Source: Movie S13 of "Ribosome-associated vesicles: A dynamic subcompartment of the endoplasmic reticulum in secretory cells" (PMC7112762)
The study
The authors combine live-cell light microscopy with cryo-electron microscopy and tomography to look at the organization of the ER in several cell types, mainly INS-1E cells, a rat insulin-secreting pancreatic beta-cell line. For the electron microscopy, cells are grown directly on EM grids.

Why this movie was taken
It is part of the control experiments on the culture conditions. INS-1E cells were seeded on fibronectin-coated gold QUANTIFOIL London-finder grids (a holey carbon film on a gold mesh), placed in glass-bottom dishes and cultured for 48 hours in complete serum-containing medium. The methods describe a fluorescent live/dead assay with confocal imaging, then overnight differential interference contrast (DIC) imaging at 37°C with 5% CO2. This movie is a single grey DIC panel with no fluorescent marker shown. No drug treatment is described. The stated interval is 30 min; no clock is printed, and the file has 61 frames. Scale bar 25 µm.

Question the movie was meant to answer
What do INS-1E cells look like, and how do they behave over time, when grown on cryo-EM grids?

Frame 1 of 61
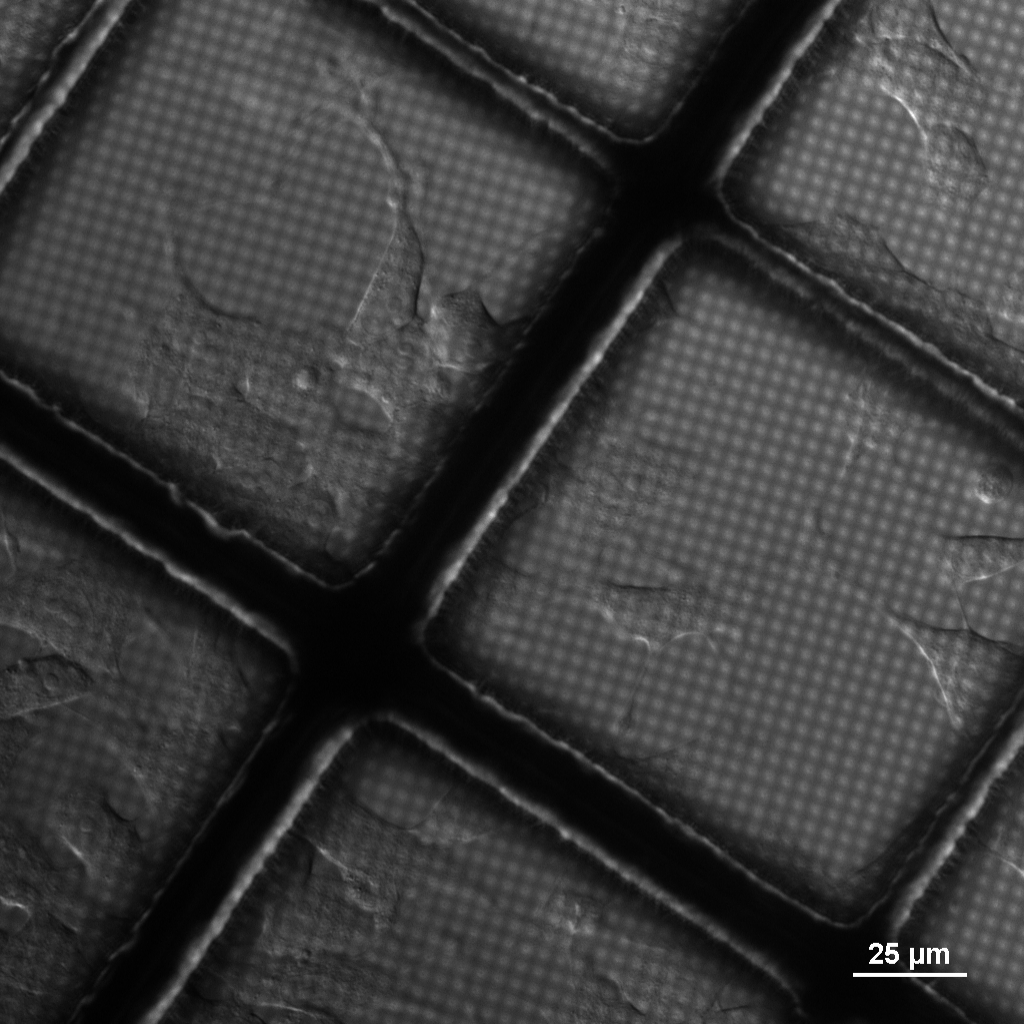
INS-1E cells, a rat insulinoma line that makes, stores and secretes insulin, are growing here as an adherent layer on a perforated carbon film held by a gold mesh. Beta cells normally sit in islets, tightly joined to their neighbours; in culture, INS-1E cells tend to grow as cohesive patches, gripping matrix through integrins (here probably the fibronectin coating) and extending actin-driven lamellae at free edges. Their secretory work depends on an extensive ER, which DIC cannot resolve. The movie asks whether cells on this support stay attached, motile and dividing, so that ER structure seen by cryo-EM can be taken as that of healthy cells.

After about 48 hours on the grid, the cells are attached and well spread. Several squares hold patches of cells in close contact, with granular cytoplasm, while others are still largely bare. The film's holes show through many cell bodies, so these cells are probably thin, which suits cryo-EM. At patch margins, cells end in broad concave edges and tapering processes, as expected of tension between adhesion sites. I see no widespread rounding or blebbing; a few small round bodies could be vacuoles or remnants of dead cells. One frame cannot show motility or division.

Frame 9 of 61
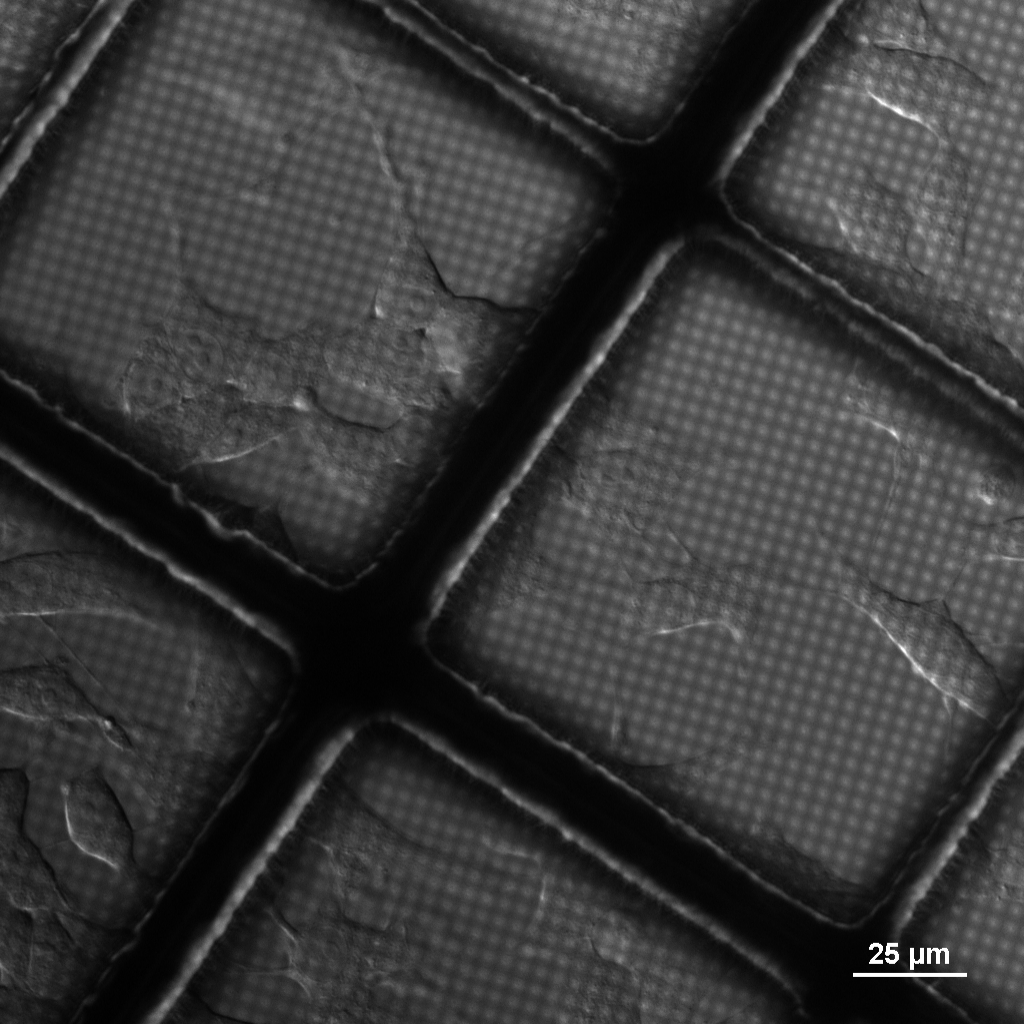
The cells are actively remodelling their shape and contacts, so the first question has an answer: over about 4 h at the stated interval, they are motile on the film. In the square holding the largest patch, the layer has drawn back from one corner, exposing film beneath a taut, curved margin, while a cell on its opposite side now spans to the grid bar along a smoother edge. In the neighbouring crowded square, cells have pulled apart into narrower bodies separated by gaps. Actomyosin contraction, with adhesions released on one side and held on the other, would probably produce this.

In the sparse square, an elongated cell's tapered end fills out some 20 µm inward within the first hour, possibly along a lamella that was already there but too thin to see. The extension then advances no further, while the body behind it narrows and begins to leave the grid bar, so protrusion comes first and the cell body follows. Faint strands already bridge from the tip toward a flat cell ahead, and thin processes lengthen nearby.

The separation could signal stress, but continued protrusion without widespread blebbing or detachment argues for ordinary rearrangement. I see no clear division.

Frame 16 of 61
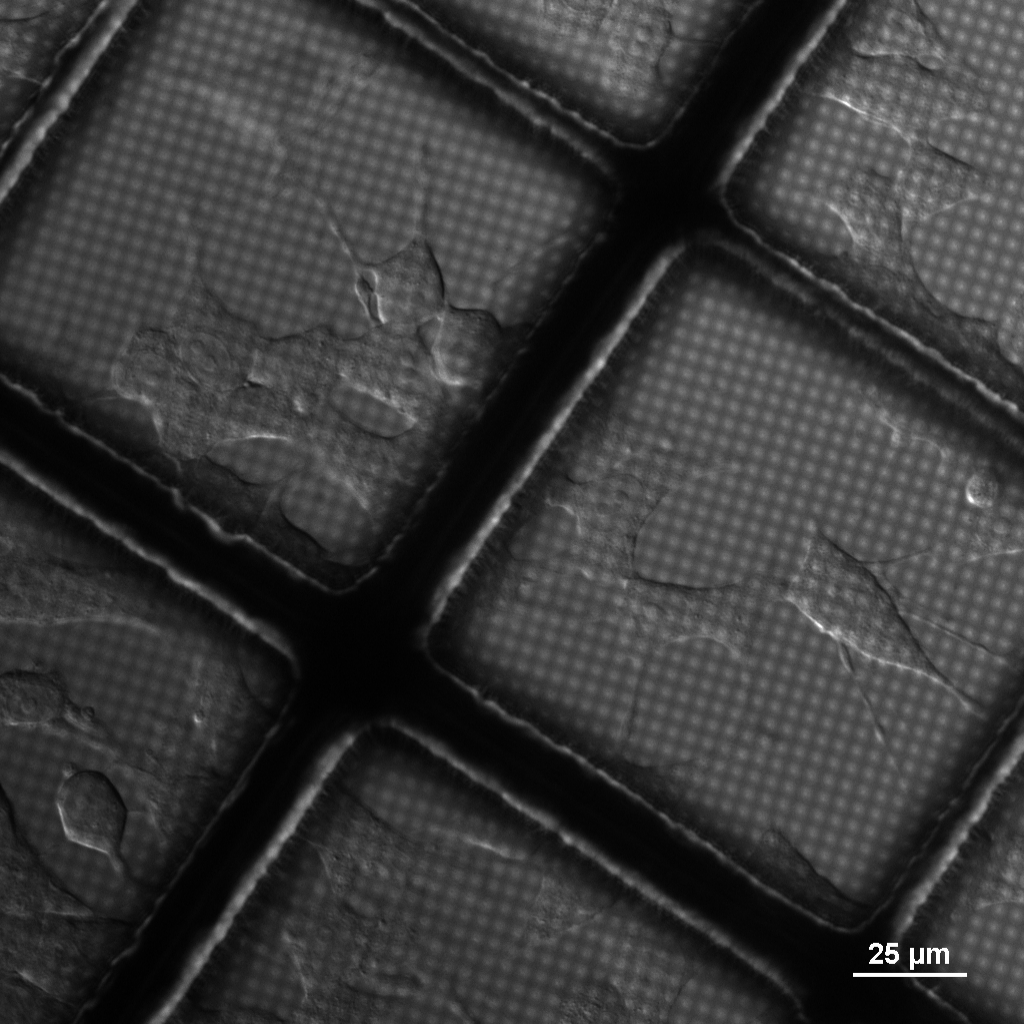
The cells keep crawling and reshaping, and in the sparse square the faint strand between two isolated cells becomes a broad junction. Over about 3.5 h the elongated cell broadens from a spindle into a wide-fronted shape, its front gaining roughly 10–15 µm while the rear stays anchored by a drawn-out tail. A sheet of cytoplasm from the flat cell joins the advancing front after about 1 h, and with a neighbour along the grid bar that flat cell forms a taut, concave margin. Actin-driven protrusion at the front with slow adhesion release behind probably explains this, and cadherins may hold the new contacts; DIC shows only apposition.

In the largest patch, one cell gathers its thin, spread edge into a compact, polygonal body tethered by fine processes, while small windows of bare film open beside it, so tension is being redistributed as well as area gained.

In the crowded square a cell rounds up over more than an hour but keeps a tail. Its nucleus, with a nucleolus, can still be seen as it rounds, which favours contraction over mitosis without excluding it. A small refractile body of about 7 µm in the sparse square may be a dying cell or fragment. I see no completed division and no general detachment.

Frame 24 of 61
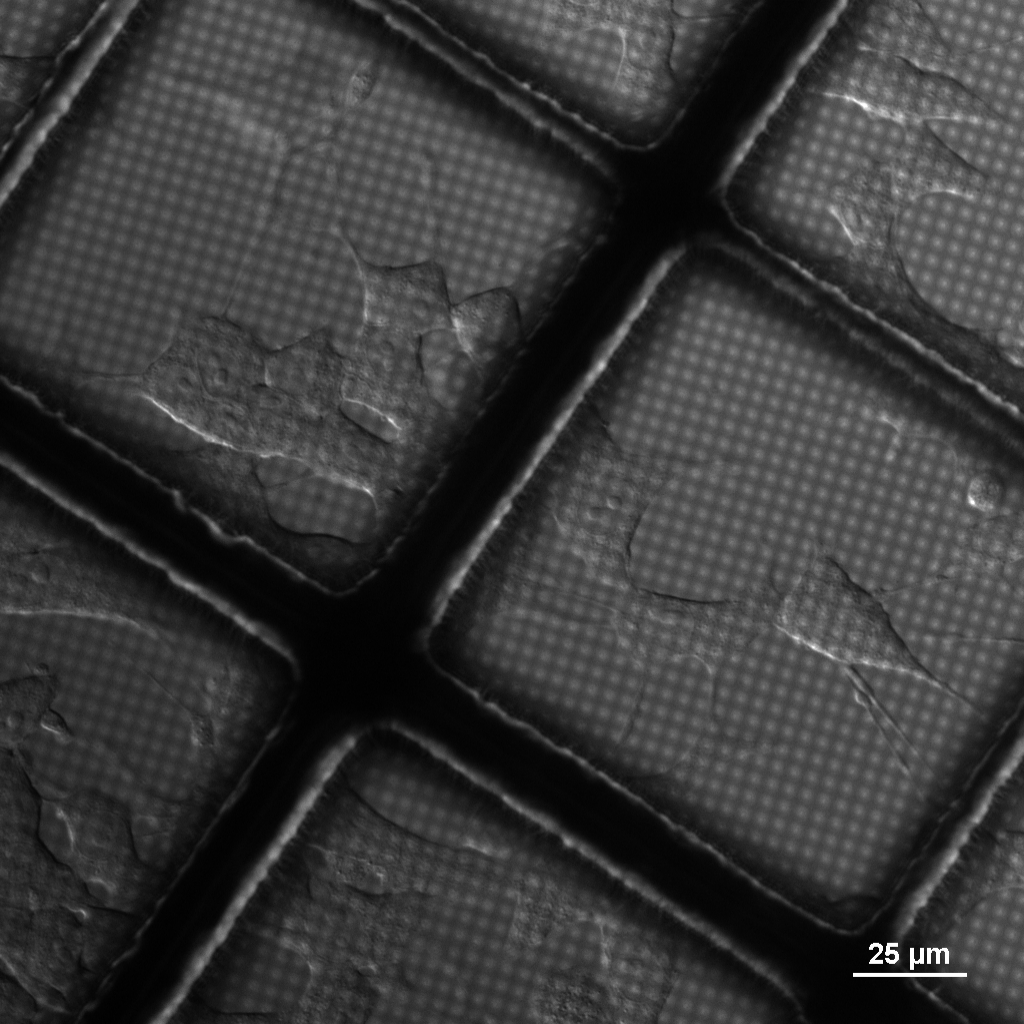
The largest patch pulls itself together, with several cells becoming a more continuous sheet. Over about 4 h, ragged lobes along its grid-bar side join by roughly the halfway point, then tighten into one smooth, nearly straight margin. The window of bare film there disappears and a neighbouring one narrows, although another opens between the sheet and a cell on the opposite grid bar, so the consolidation is not complete. The compact polygonal cell spreads again and broadens its contact with the sheet. Protrusion followed by actomyosin tension along the shared edge probably explains this; cadherin adhesion could hold the cells together, but DIC cannot show it.

In the crowded square, the rounded cell takes its tail back into its body within about 1 h, then flattens and spreads until it meets the neighbouring sheet. Its nucleus is visible again and no daughter pair appears, so this was a temporary contraction rather than mitosis. In the sparse square, the tailed cell becomes more triangular while its tail stays anchored, and the concave margin beside it persists. Continued spreading argues against general decline, although the refractile body remains unexplained.

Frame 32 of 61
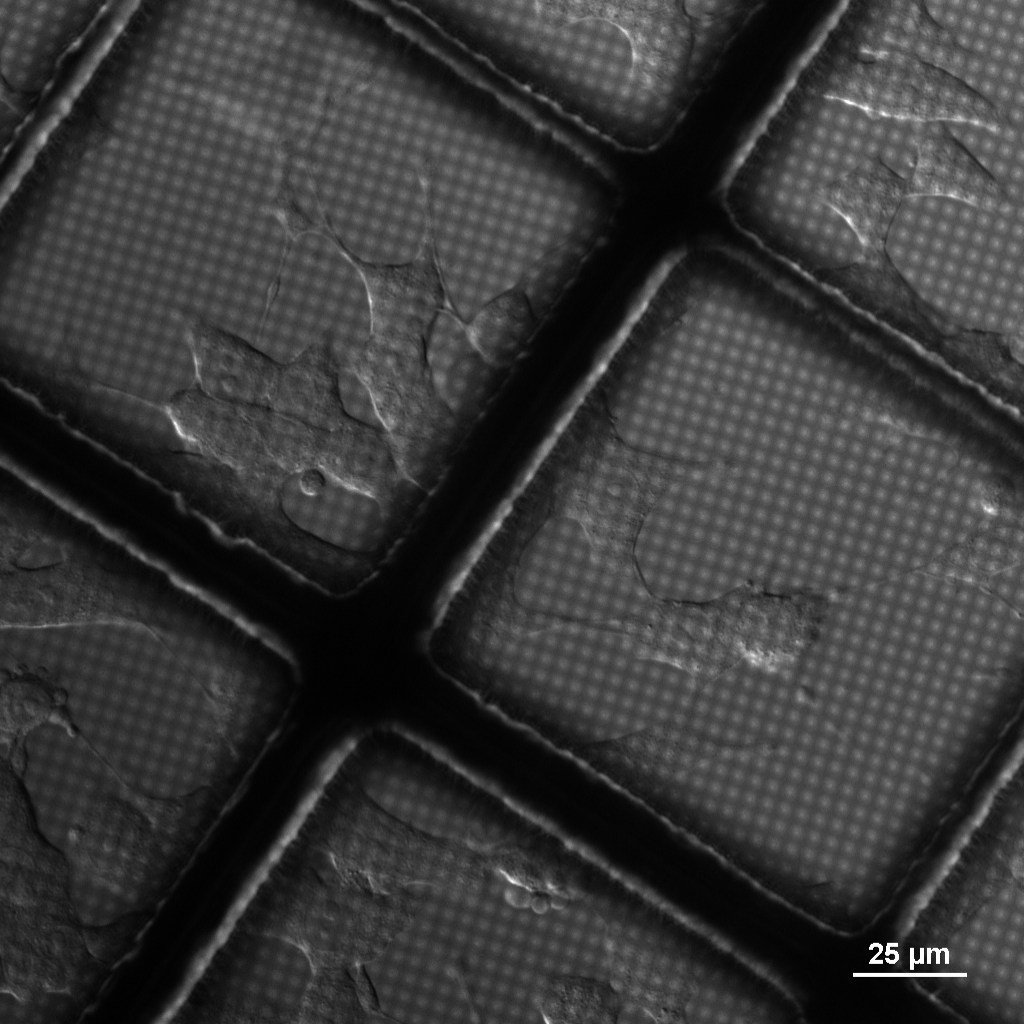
The tailed cell in the sparse square finally releases its rear, completing the slow crawl that began earlier. It first moves closer to its flat neighbour with the tail still anchored; then, within a single 30-min interval, its rear snaps in by about 30 µm and the body is short and thick, pressed against that neighbour. So rapid a shortening after hours of anchorage suggests that rear adhesions gave way under stored actomyosin tension. The released end is lumpy, with small blebs, as a cortex left under excess contraction might be. The thin strands behind it also shrink to a small bead, probably a retraction remnant. The neighbour meanwhile thins to strands toward the grid bar, opening a new window of film.

The largest patch loses the straight margin it had gained and contracts into angular lobes with concave edges, so that consolidation was temporary.

In the square below, a cell that was spread flat turns into a cluster of round blebs within another 30 min, late in the interval, and smaller blebs multiply on a compact crowded-square cell whose nucleus stays visible. This could be local cell death or reversible, contraction-driven blebbing; most cells remain spread. I see no clear division.

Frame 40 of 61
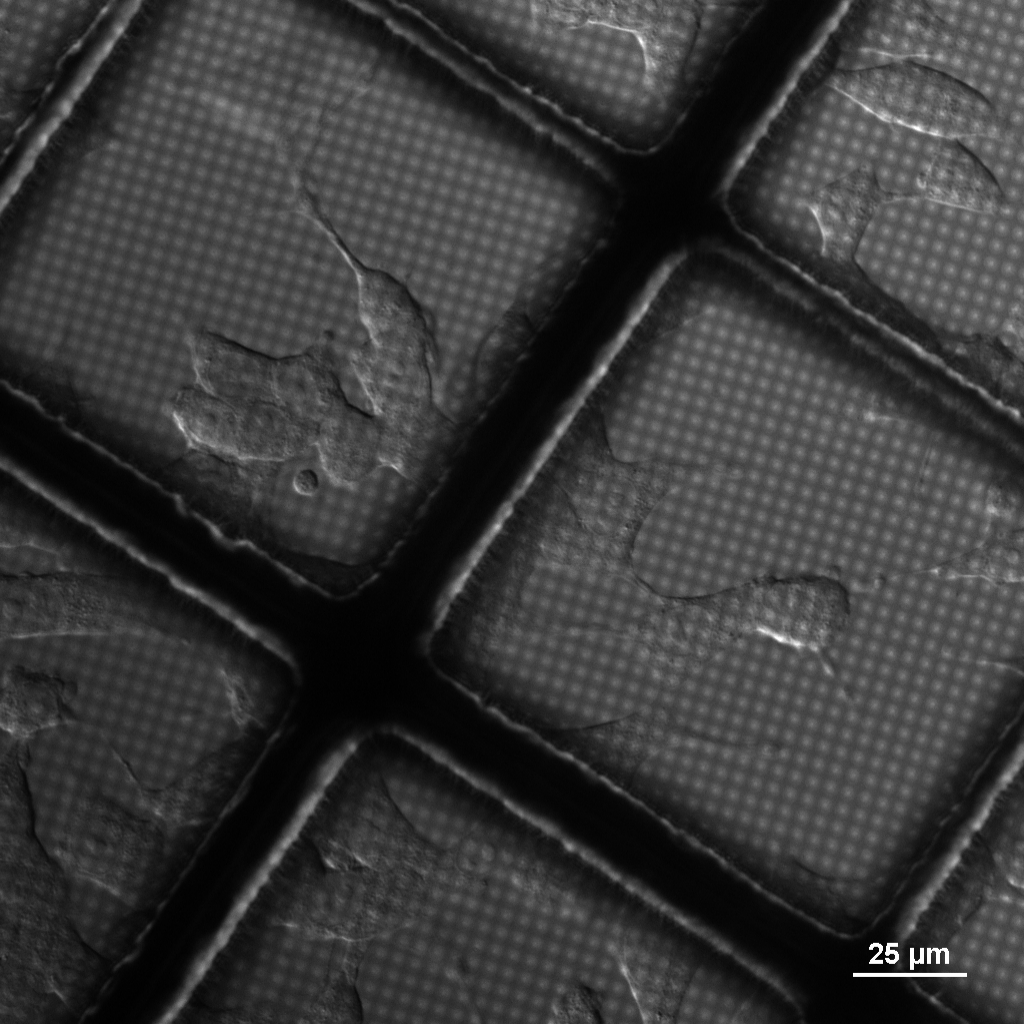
The cells alternate between contraction and spreading, and one blebbing cell recovers. In the square below, the blebs merge into one about 7–8 µm wide, which is gone within about 2 h; the cell then has a smooth edge and by the end has spread thin and granular again. That makes this episode reversible blebbing rather than death. Blebs usually retract within a minute or two as actin cortex reforms inside them (PMC4632591), so at this sampling small blebs seen in successive frames are probably new ones. The compact crowded-square cell keeps blebbing throughout.

In the largest patch, fine processes withdraw over about 4 h and the angular lobes gather into compact, sharply outlined bodies, one still held by a long tail. The strand joining this patch to the cell beside the grid bar persists for about 3 h, then is lost, leaving a clean gap. Contractile tension probably outlasted adhesion there.

In the sparse square, the cell beside the grid bar does the opposite: its granular cytoplasm moves roughly 10 µm back across the window of film that had opened, without closing it. The cell that released its tail smooths its former rear and pushes it about 5–6 µm back the way it came, so its forward crawl has stopped. I see no clear division.

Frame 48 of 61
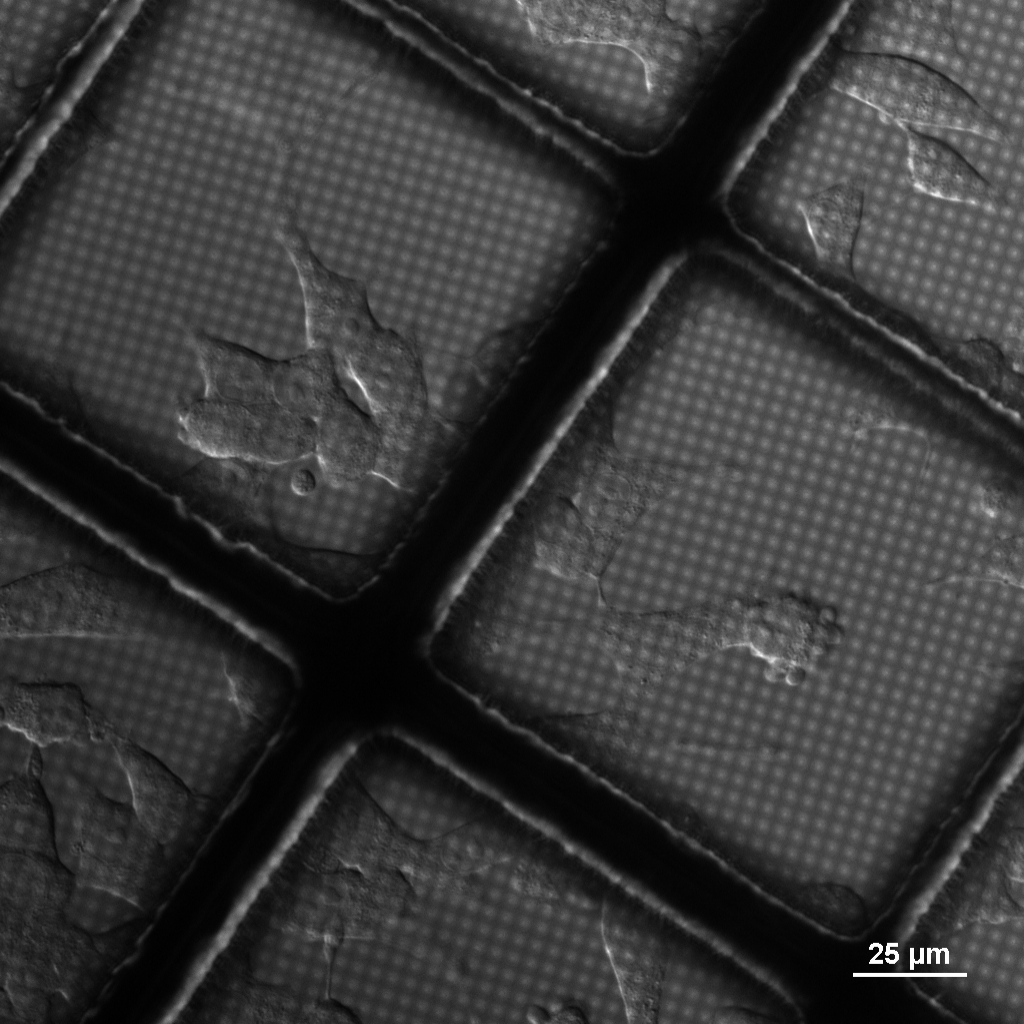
The long process on the largest patch now behaves less like a trailing tail than a traction-bearing extension. Over about 4 h the cell's body moves into its base and broadens it into a wedge, while the outer strand thins and shortens. The other end stays joined to the sheet, so the cell probably pulls on distal adhesions without giving up its neighbours.

In the sparse square, the flat cell beside the grid bar gathers into a thicker, angular body during the first half of the interval, reopening film beside a narrow remaining link. Beyond that link, the cell that had released its tail blebs along its free end, its former rear, from about midway and ends with a cluster of blebs about 2–5 µm wide. Actomyosin pressure locally detaching the membrane from its cortex would produce such blebs, but early apoptosis is possible; the broad attachment remains.

In the adjacent upper square, cells separate as a bridge is lost. In the crowded square, a flat cell beside the grid bar rounds up within about 1 h, moves some 15 µm off the bar within another, then spreads into a tapered form whose process reaches the blebbing cell nearby. It is briefly two-lobed on the way, but one body remains, so I read this as movement rather than division.

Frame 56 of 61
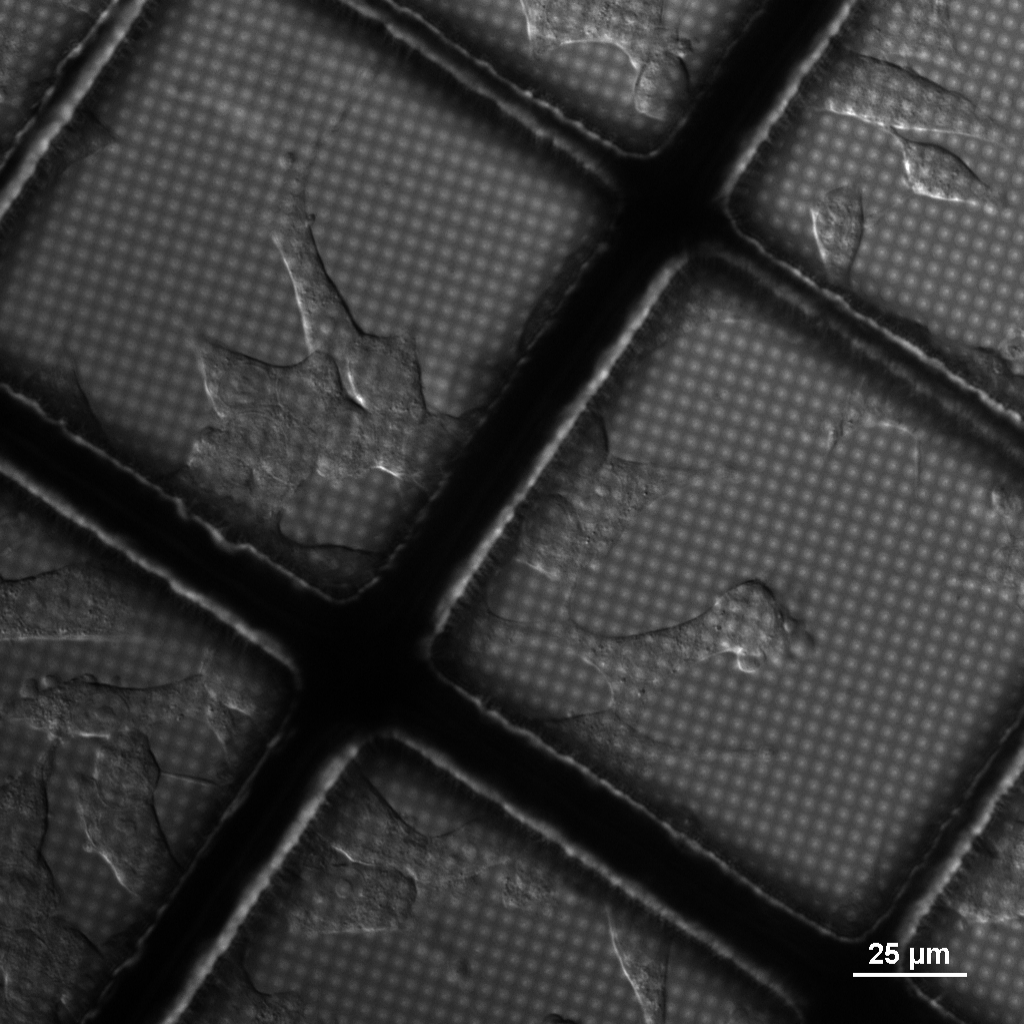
A cell that has blebbed for about 12 h spreads again, so blebbing alone is not a sign of death here. In the crowded square, the compact cell still blebs along its margin for much of the interval, then within about 1 h stretches some 20 µm toward the grid-bar corner, meeting a process there while blebs remain at its rear. Falling cortical contractility and renewed actin-driven protrusion would explain this switch.

The blebbing cell in the sparse square does not recover in the same way. Its blebs subside for only about half an hour, return within about 1.5 h and keep changing position, and late in the interval its free end draws back by roughly 10 µm. It ends with a rounder head and a few small blebs, still joined to the spread cytoplasm at its base, so sustained contraction or early apoptosis both remain possible.

In the largest patch, the thick lower lobe flattens late and merges with thin cytoplasm along the bar. The nearby round body shifts between frames and then disappears, so it was probably a loose remnant. The wedge narrows to a taut, straight process as its cytoplasm draws back, so its earlier advance has not so far become migration. I see no clear division.

